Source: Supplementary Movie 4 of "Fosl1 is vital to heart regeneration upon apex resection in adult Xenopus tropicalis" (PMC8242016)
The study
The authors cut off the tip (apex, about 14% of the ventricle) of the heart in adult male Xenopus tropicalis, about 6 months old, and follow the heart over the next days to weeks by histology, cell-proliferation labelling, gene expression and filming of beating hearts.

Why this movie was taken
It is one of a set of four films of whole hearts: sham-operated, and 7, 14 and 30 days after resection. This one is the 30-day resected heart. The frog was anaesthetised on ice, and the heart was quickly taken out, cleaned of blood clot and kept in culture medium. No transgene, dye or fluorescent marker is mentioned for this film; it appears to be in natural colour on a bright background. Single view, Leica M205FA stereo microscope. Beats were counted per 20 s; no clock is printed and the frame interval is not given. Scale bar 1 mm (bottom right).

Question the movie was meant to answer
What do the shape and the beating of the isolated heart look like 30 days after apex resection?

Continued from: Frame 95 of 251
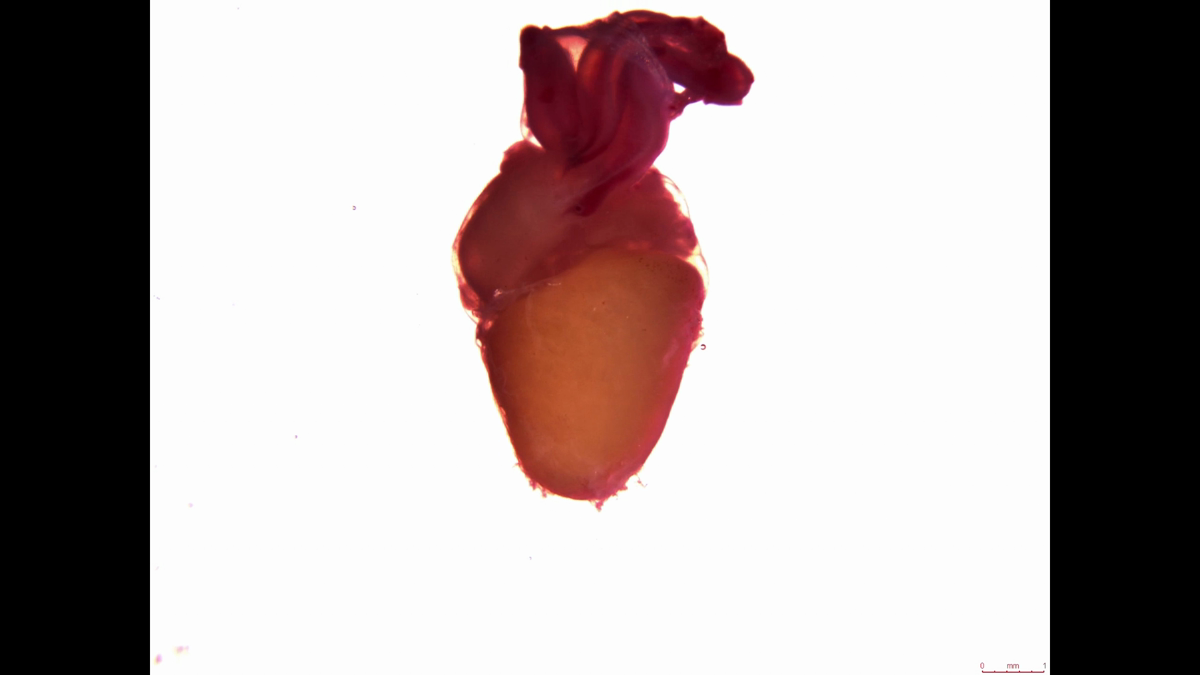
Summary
The frog heart drives itself: pacemaker tissue, normally in the sinus venosus, excites the atria, then, after slow conduction through atrioventricular muscle, the single ventricle, which ejects through the conus arteriosus. The notes follow six cycles (frames 1–95), with the ventricle short near frames 13, 28, 45, 60, 78 and 93. Over all 251 frames it contracts 16 times, every 15.8 frames, without a dropped beat and with the tip always travelling about 0.25 mm. Each picture is held for two or three frames, so one beat has only about six pictures. Overlaying all the beats, atrial contraction leads ventricular contraction by roughly a third of a cycle (about 5 frames), and the ventricle stays short for nearly another third before letting go quickly. True shortening is only about 0.1–0.2 mm (3–4%), because the base tilts and lifts too. The lower half thickens slightly in contraction, slims by about 5% as it lengthens (frames 18, 33, 50, 65, 83), then widens again before the atria contract (frames 23, 38, 70), perhaps by passive filling. The arterial arches sink from ventricular relaxation until atrial contraction and rise as the ventricle contracts and relaxes, probably through conus shortening and release combined with ejection. Heart and bath particles sway sideways together and return with each beat.

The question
The movie answers this partly. At 30 days the ventricle is a closed, tapered cone about 4 mm long, with a rounded tip fringed by small tissue tags (frame 1) and no bulge in contraction (frames 28, 78, 95). The tip is blunter than in the sham film: a tenth of the way up, the ventricle is 42–46% of its greatest width, against about 35%. Beating is regular and ordered throughout. If the four films share the same frame timing, this heart beats slightly more often per clip (16) than the sham (14), 7-day (13) and 14-day (12) hearts, but that is one heart each, and no printed clock gives a rate. The apex follows shortening and relaxation (compare frames 28 and 78 with 50). Whether it contracts actively is not answered, because muscle above could carry a passive scar.

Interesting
1. The arches sink and the conus base slides before the atrial shoulder flattens (frames 23, 55, 70, 88), starting as soon as the ventricle lengthens. Conus muscle may contract late, after the ventricle relaxes. The timing is fairly certain, the cause moderately so; arterial recoil remains possible. Electrodes on atrium, ventricle and conus, or calcium imaging, would test it.

2. From rest to contraction, surface marks between the ventricle's base and its lower third draw together by about 3–5%, while marks across the apical fifth shorten little or not at all (frames 35–45 and the averaged beats). A stiffer, less contractile apex would do this, but so would tilting and rolling, which shift the base sideways more than the tip. I am fairly unsure of the cause. Two-view strain tracking of sham and resected hearts at controlled filling pressure would separate these.

3. Tags persist at the healed tip (frames 1, 50, 95). They may be torn pericardial adhesions or residual repair tissue; this is a guess, though some resected hearts of this species do heal with adhesions (PMC9926761). Histology for collagen, epicardial and muscle markers would identify them, and optical mapping would show whether the tip beneath is excitable.

